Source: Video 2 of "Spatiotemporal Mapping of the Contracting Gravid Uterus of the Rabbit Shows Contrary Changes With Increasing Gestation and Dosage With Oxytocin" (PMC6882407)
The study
The authors film the left uterine horn (cornu) of anaesthetised pregnant rabbits, kept connected to the animal but lying in a warmed, oxygenated saline bath. They map local wall movement at mid (18–21 days) and late (28 days) gestation, and test oxytocin and then salbutamol.

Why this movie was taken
It shows a 28-day uterus during the highest intravenous oxytocin dose (16 IU; listed as 16 IU/h in a table); a companion movie shows 28-day activity without oxytocin. The grey image is the uterine surface dusted with carbon particles (dark specks), whose displacement is tracked. The coloured ellipse, placed over a fetus and aligned with the long axis of the horn, overlays area strain rate: yellow = rapidly shrinking (contracting), red = more slowly contracting, blue = expanding (one figure legend instead gives red as high, yellow as medium). Black is not defined. Single panel; no clock or scale bar in the frames shown, and playback speed is not stated.

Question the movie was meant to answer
Where in the mapped uterine wall does contraction occur under oxytocin, and how do the size, shape and position of contracting areas change over time?

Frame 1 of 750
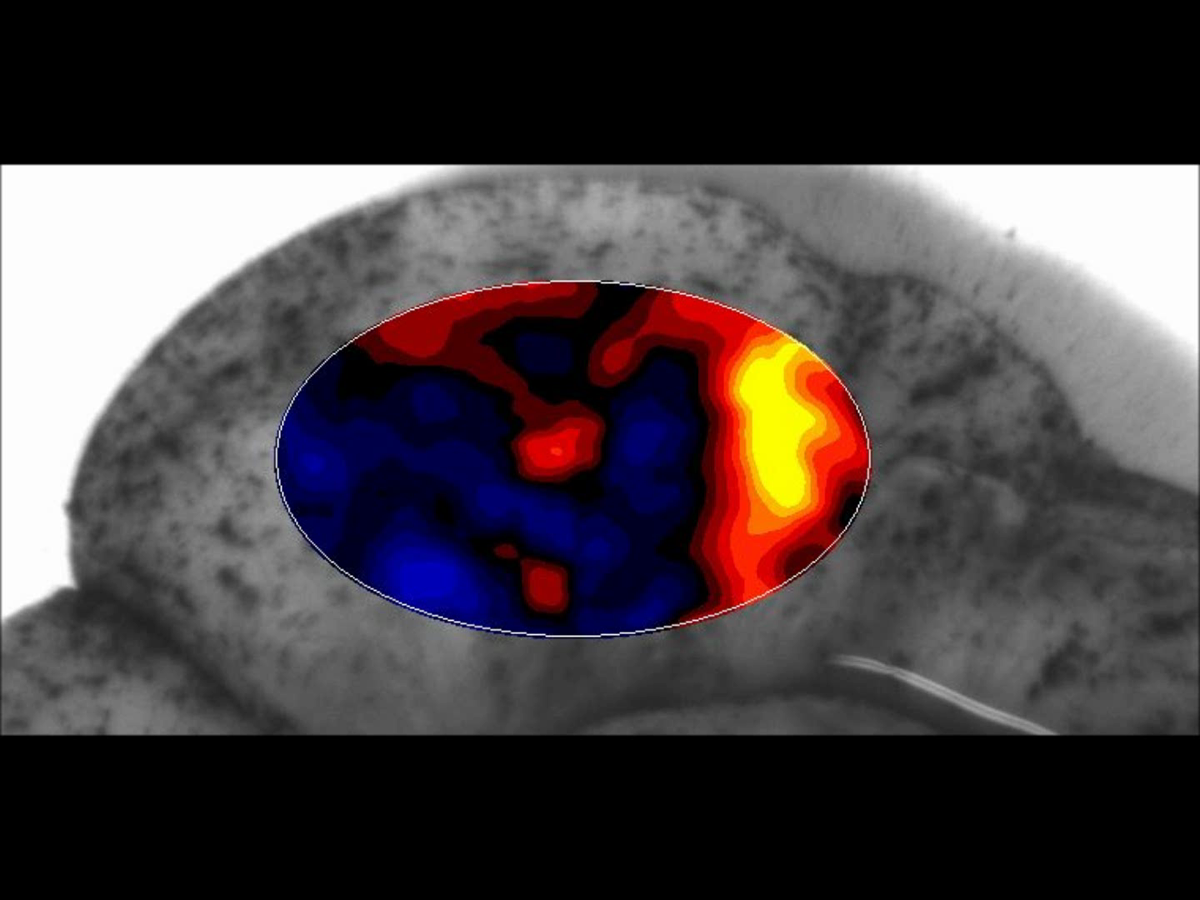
This is the wall of a rabbit uterine horn at 28 days, a few days before term, stretched over a fetus. Its motor is the myometrium: an outer longitudinal and an inner, roughly circular layer of smooth muscle. In uterine muscle generally, action potentials let calcium in through L-type channels, activating myosin light-chain kinase and shortening the cells, while gap junctions, which typically increase toward term, pass excitation to neighbours. Oxytocin, acting through Gq-coupled receptors, raises intracellular calcium and excitability. At the highest oxytocin dose, the question is whether the wall contracts as one sheet or in local patches, and whether those patches move, merge or fade. Carbon specks on the serosa report how fast each area shrinks or expands, not its force.

The wall is already active but not in unison. Muscle at the end nearest the narrowing of the horn is shortening fastest, in a broad band across the horn's long axis. Slower contraction runs along one long margin, and small separate foci lie mid-wall. Most of the remaining wall is expanding, through relaxation or probably passive stretch by the contracting muscle and displaced contents. One frame cannot show whether the band is travelling or which muscle layer drives it.

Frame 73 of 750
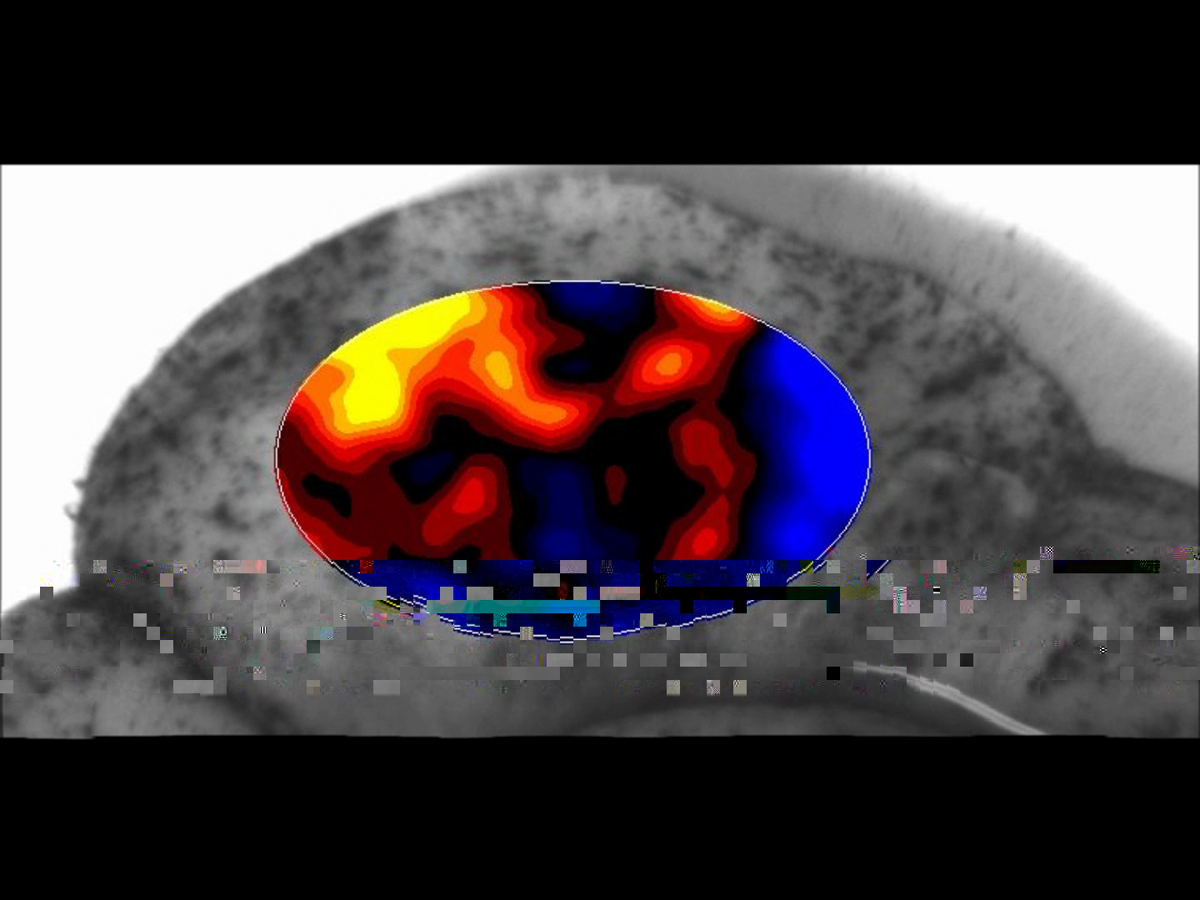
The muscle's fastest shortening has switched from one end of the mapped wall to the other. The transverse band near the narrowing weakened, shifted slightly toward mid-wall and broke into small foci, and the wall behind it, at that end, went from contracting to strongly expanding. Meanwhile, the slow contraction along the long margin became concentrated toward the rounded end, then intensified into a broad patch with an arm reaching mid-wall. The horn's outline there has drawn in slightly, which fits real shortening.

The band did not sweep across the centre: it faded while the second patch grew. Excitation may have spread along the margin, or the second patch may be an independent pacemaker site; strain alone cannot tell. Expansion behind the band is probably relaxation, aided by stretch as contraction elsewhere pushes on the contents. So even at this oxytocin dose, the muscle here contracts in shifting patches rather than as one sheet. Image corruption hides the lower margin's current state.

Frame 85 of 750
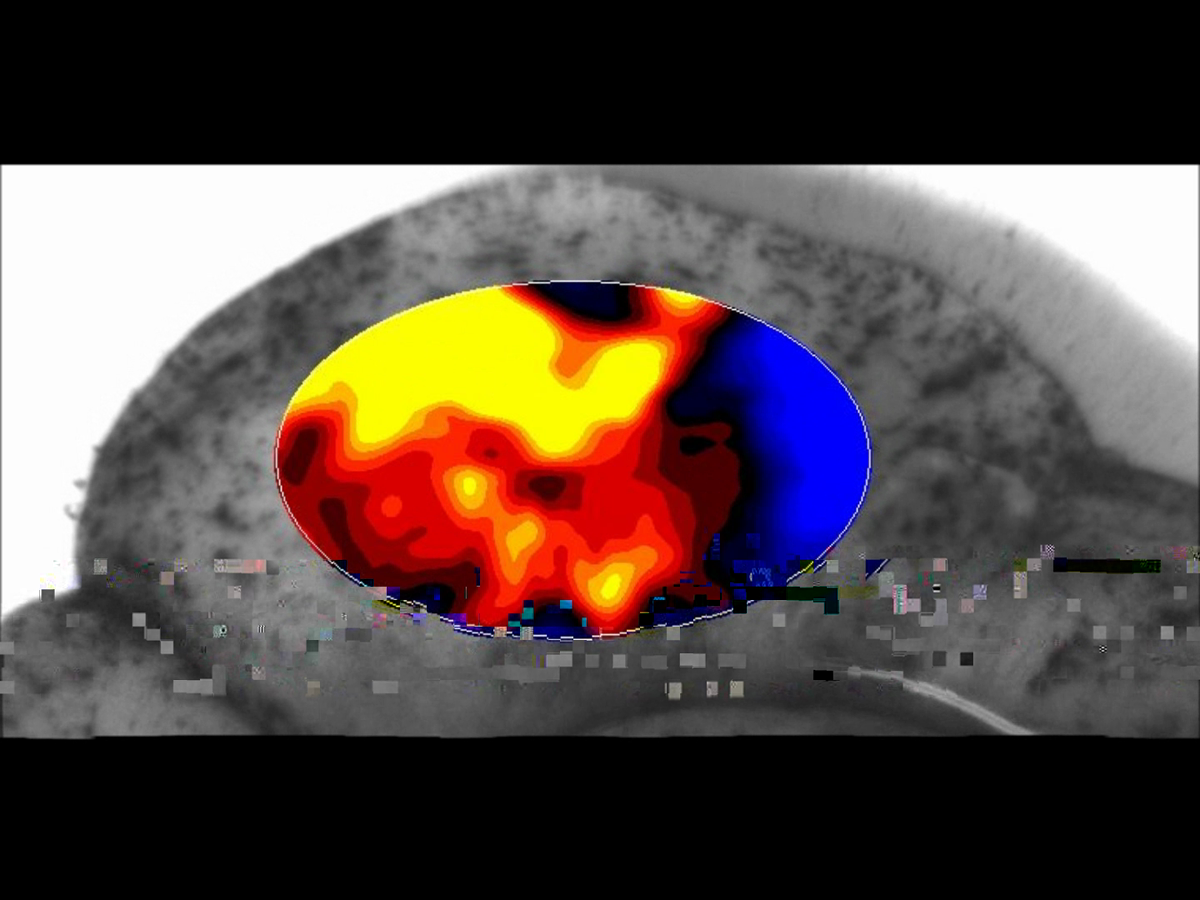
The myometrium is now recruiting most of the mapped wall into one contraction. The fast-shortening patch near the rounded end first enlarged along the long margin and toward mid-wall, then joined the separate focus beyond it. Central muscle that had been expanding or nearly still began to shorten, and its small foci grew and linked up, some reaching the opposite margin as far as the corrupted image shows.

This looks like both spread from the patch and local recruitment, since foci strengthened ahead of the advancing edge. Gap-junction coupling under oxytocin probably helps them merge, though stretch-triggered firing or excitation from the other muscle layer could contribute.

The end near the narrowing still expands strongly, with a nearly stationary border. That muscle may be refractory after its earlier contraction, or simply stretched by its neighbour. The earlier contrast of patches versus a sheet needs refining: patches can coalesce into a broad, though incomplete, contracting domain.

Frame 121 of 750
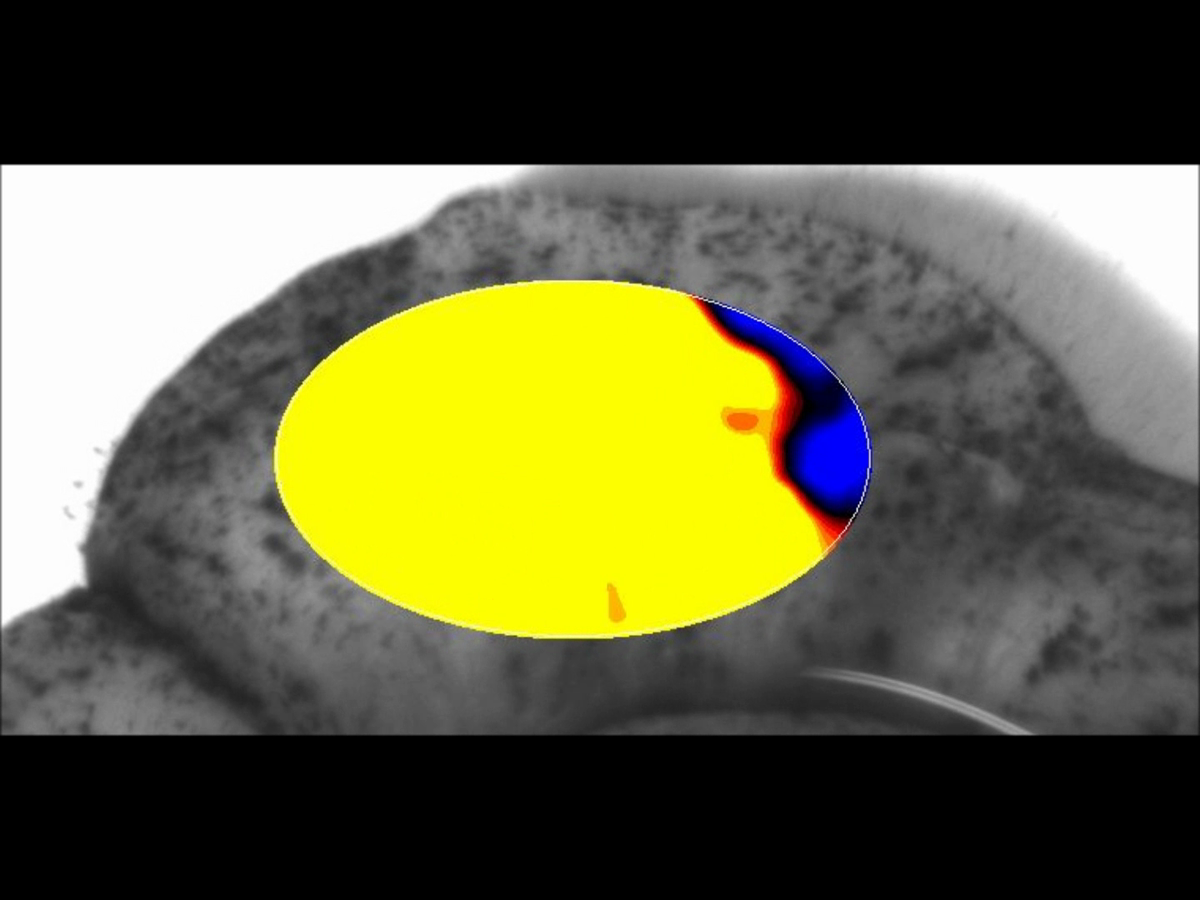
The myometrium has turned its linked patches into one near-continuous contraction, with almost all the mapped wall shortening at or above the top of the strain scale. Recruitment came in two phases. The central gaps filled quickly, with the long margin away from the first patch joining last. Then the contraction's edge crept toward the narrowing, reaching furthest along that same late margin. Filling from several sides fits well-coupled muscle in which many sites reach threshold almost together, rather than one travelling wave; raised excitability under oxytocin probably favours this. The horn's outline has flattened and kinked beside the first patch, with carbon specks more crowded there, so shortening is accumulating.

The expanding wall near the narrowing has shrunk to a small cap and its expansion is weakening in places. It may be recovering from refractoriness and being recruited, or its stretch may be easing. The border I called nearly stationary is therefore movable, though slow. The saturated scale could still hide differences in rate within the sheet.

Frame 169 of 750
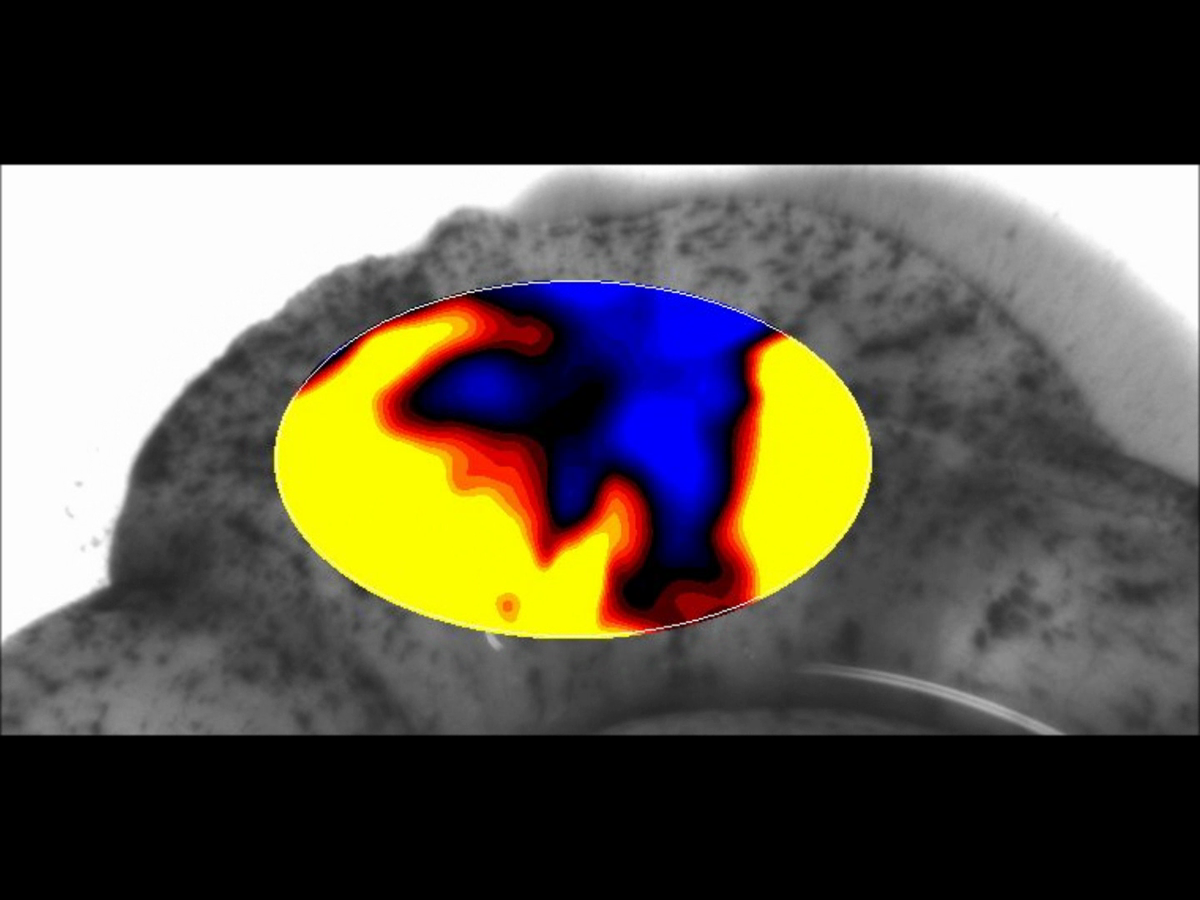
The myometrium briefly shortened almost as one sheet, and its middle is now lengthening while both ends still contract. The cap near the narrowing was recruited first, leaving only slow spots along its margins. This supports recovered excitability there, although easing stretch could contribute. The sheet then broke up from within: two small, slower-shortening spots already present inside it deepened, another appeared mid-wall, and expansion regrew from the last unrecruited stretch of long margin. These weak points linked and then widened rapidly into a domain reaching nearly across the horn.

Relaxation therefore did not follow the order of recruitment: much of the first-active patch near the rounded end is still shortening. The central cells are probably repolarising and clearing calcium, letting phosphatase dephosphorylate myosin, but the contracting ends could also be stretching them through the wall or by displacing contents. The outline at the rounded end has drawn further in, consistent with sustained shortening there. Oxytocin at this dose thus permits near-synchronous contraction, but only transiently.

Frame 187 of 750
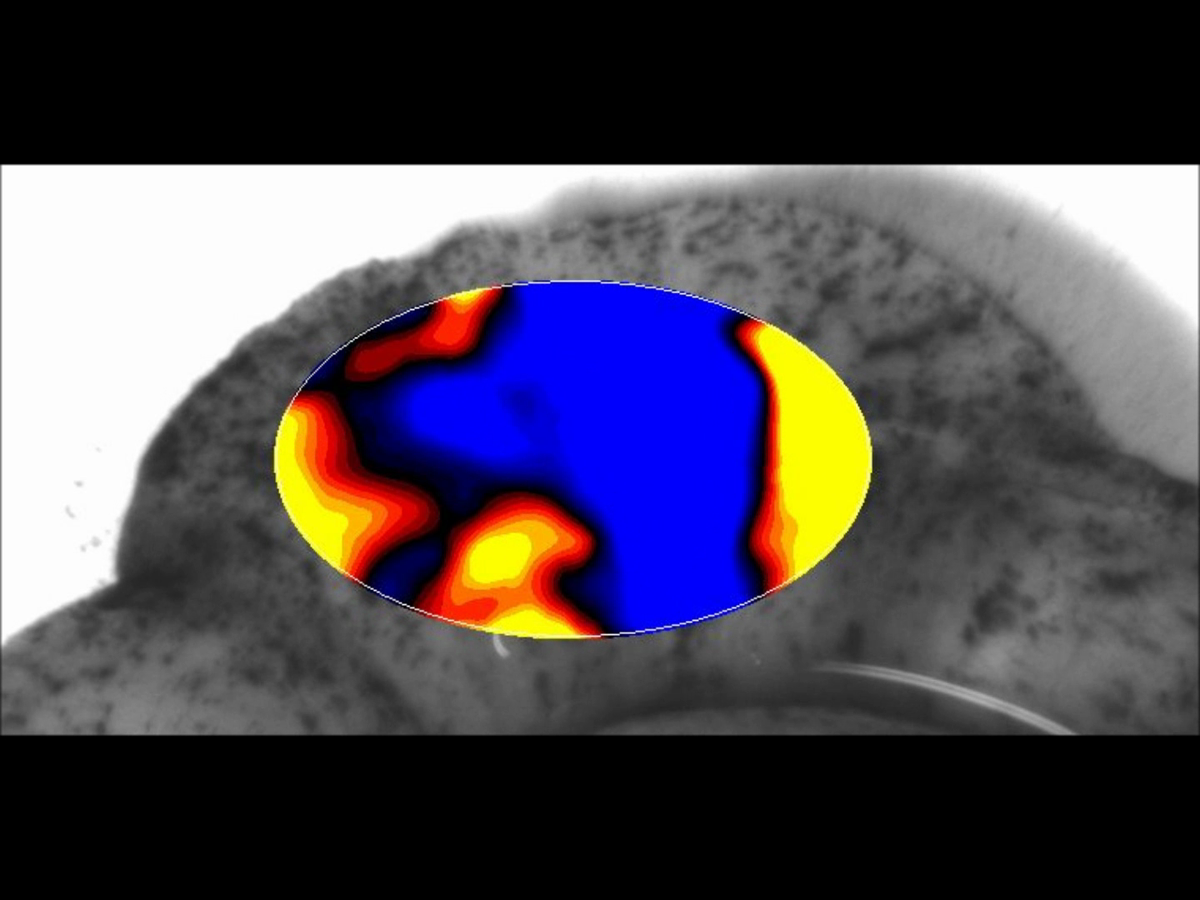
The myometrium's relaxation is now spreading into the rounded end and breaking that contracting domain into remnants. The central expansion first became stronger and nearly uniform across the horn. Muscle along one long margin then slowed to a thin, weakly shortening arm, while a new slow spot inside the opposite side deepened into an expanding gap. This gap helped separate a fragment at the rounded tip from an island beside the margin. Relaxation thus both advances from the centre and starts locally, probably because cells repolarise and clear calcium at different times, although stretch from neighbours could also contribute.

The end near the narrowing, the last large area recruited, keeps shortening quickly behind a border that has straightened but barely moved. At this larger scale, then, offset partly follows recruitment order after all, despite the early break-up in the middle. Its continued pull could be lengthening the centre. The outline remains drawn in, so the expanding muscle has probably not yet regained its length.

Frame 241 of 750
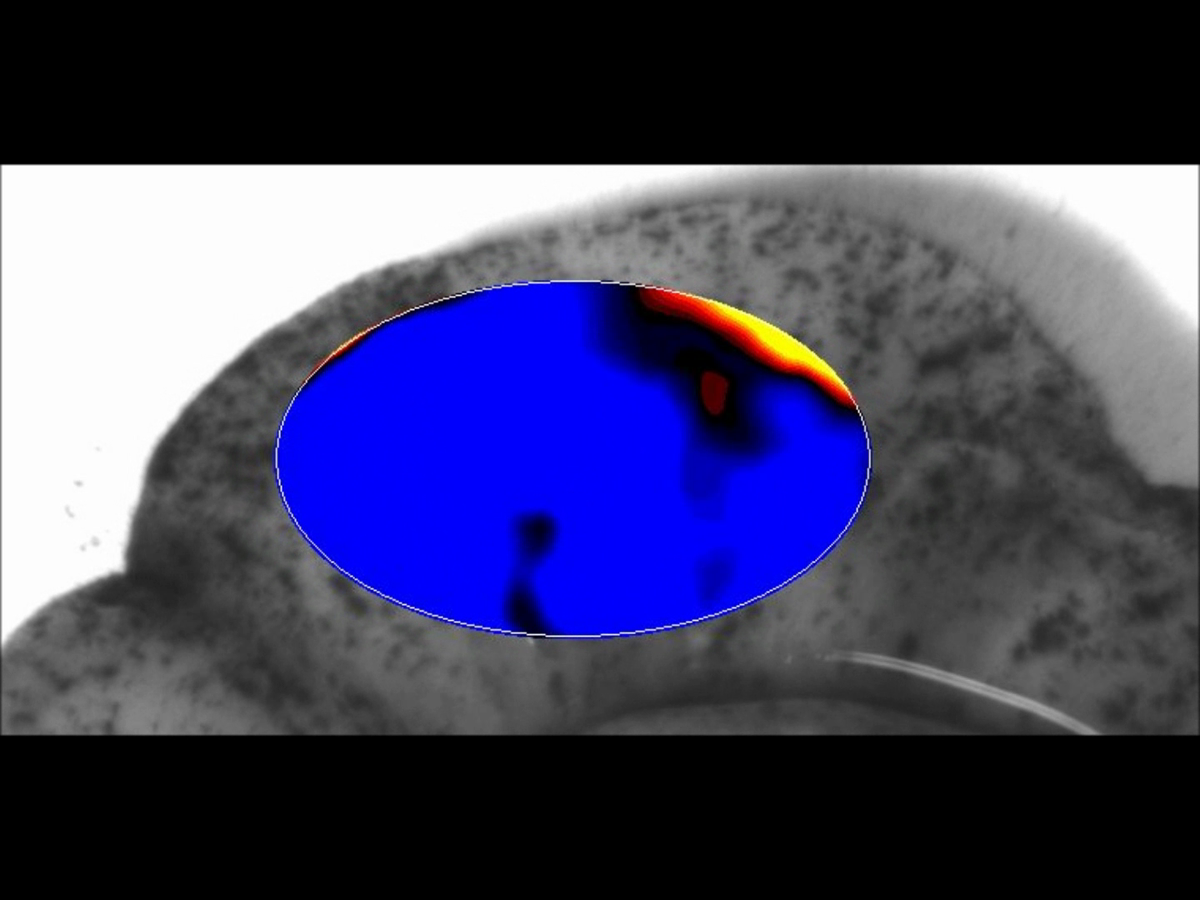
The myometrium has moved into near-global relaxation, with almost all the mapped wall now lengthening. Its remnants mostly shrank and weakened in place rather than travelling: the rounded tip went first, then the mid-margin island. The end near the narrowing held on longest, retreating to a strip that extended briefly along one long margin, so late-recruited muscle does relax late.

Central expansion continued after most of both ends had stopped shortening, so pull from those ends is unlikely to be its main cause. The cells are probably dephosphorylating myosin as calcium falls, while fetus and fluid push the wall back out, perhaps helped by contraction beyond the map. Recovery is incomplete: specks beyond the two ends of the map have regained less than half of the length lost along the horn. The kinked outline has smoothed, but the rounded end is drawn further in than before and has not yet bulged out, so lengthening of the mapped wall comes before refilling at that end.

Along the strip's inner side, a patch of wall stopped expanding and now contains a tiny, slowly contracting spot. This may be early re-excitation, or merely uneven recoil. Shortening also flared briefly along the margin toward the rounded end, though rolling of the curved surface could mimic it. Oxytocin is thus still permitting widespread relaxation between contractions.

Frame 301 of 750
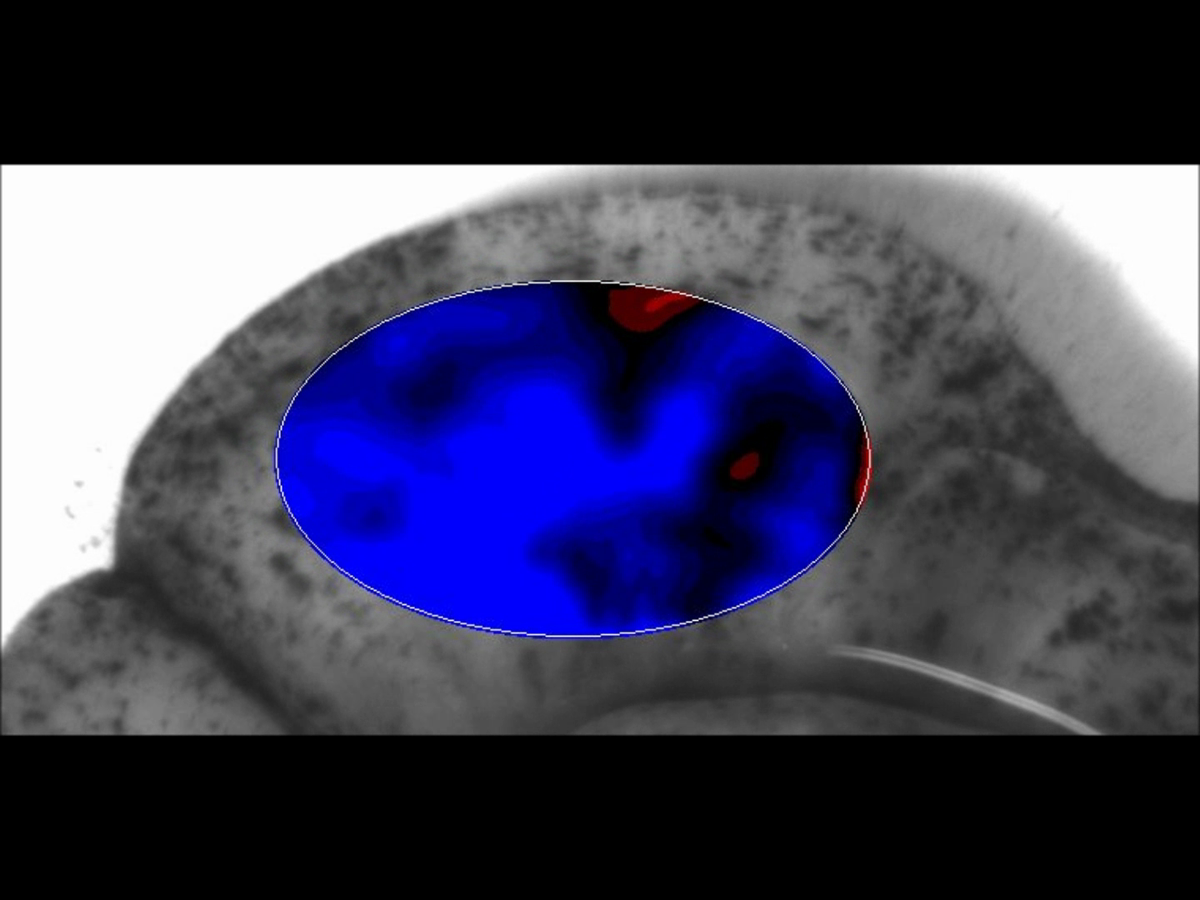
The myometrium's relaxation is slowing, although almost all the mapped wall is still lengthening. Lengthening has eased over the rounded end and along the margins, while the centre still expands at the top of the scale. The outline at the rounded end has now swung from drawn in to bulging outward, and specks beyond the two ends of the map are about as far apart as at the start of the movie. The wall has therefore regained the length it lost along the horn, as calcium clearance and the push of fetus and fluid would allow. That need not be its resting length, because muscle was already active then.

Near the narrowing, the muscle made a weak, abortive effort. The marginal strip did not simply retreat: it first widened inward and merged with the tiny spot, then separated, faded and shrank toward mid-horn. The spot strengthened briefly, then persisted at a slow rate. A transverse zone of nearly still wall formed across the horn, with a second, transient slow focus, before becoming patchier. Its orientation suggests weak activity in circular bundles, but uneven recoil would look similar. Slow shortening also appeared at the edge nearest the narrowing.

None of these foci recruited the wall, so even under high oxytocin local activity does not always spread, perhaps because neighbouring cells remain refractory or below threshold.

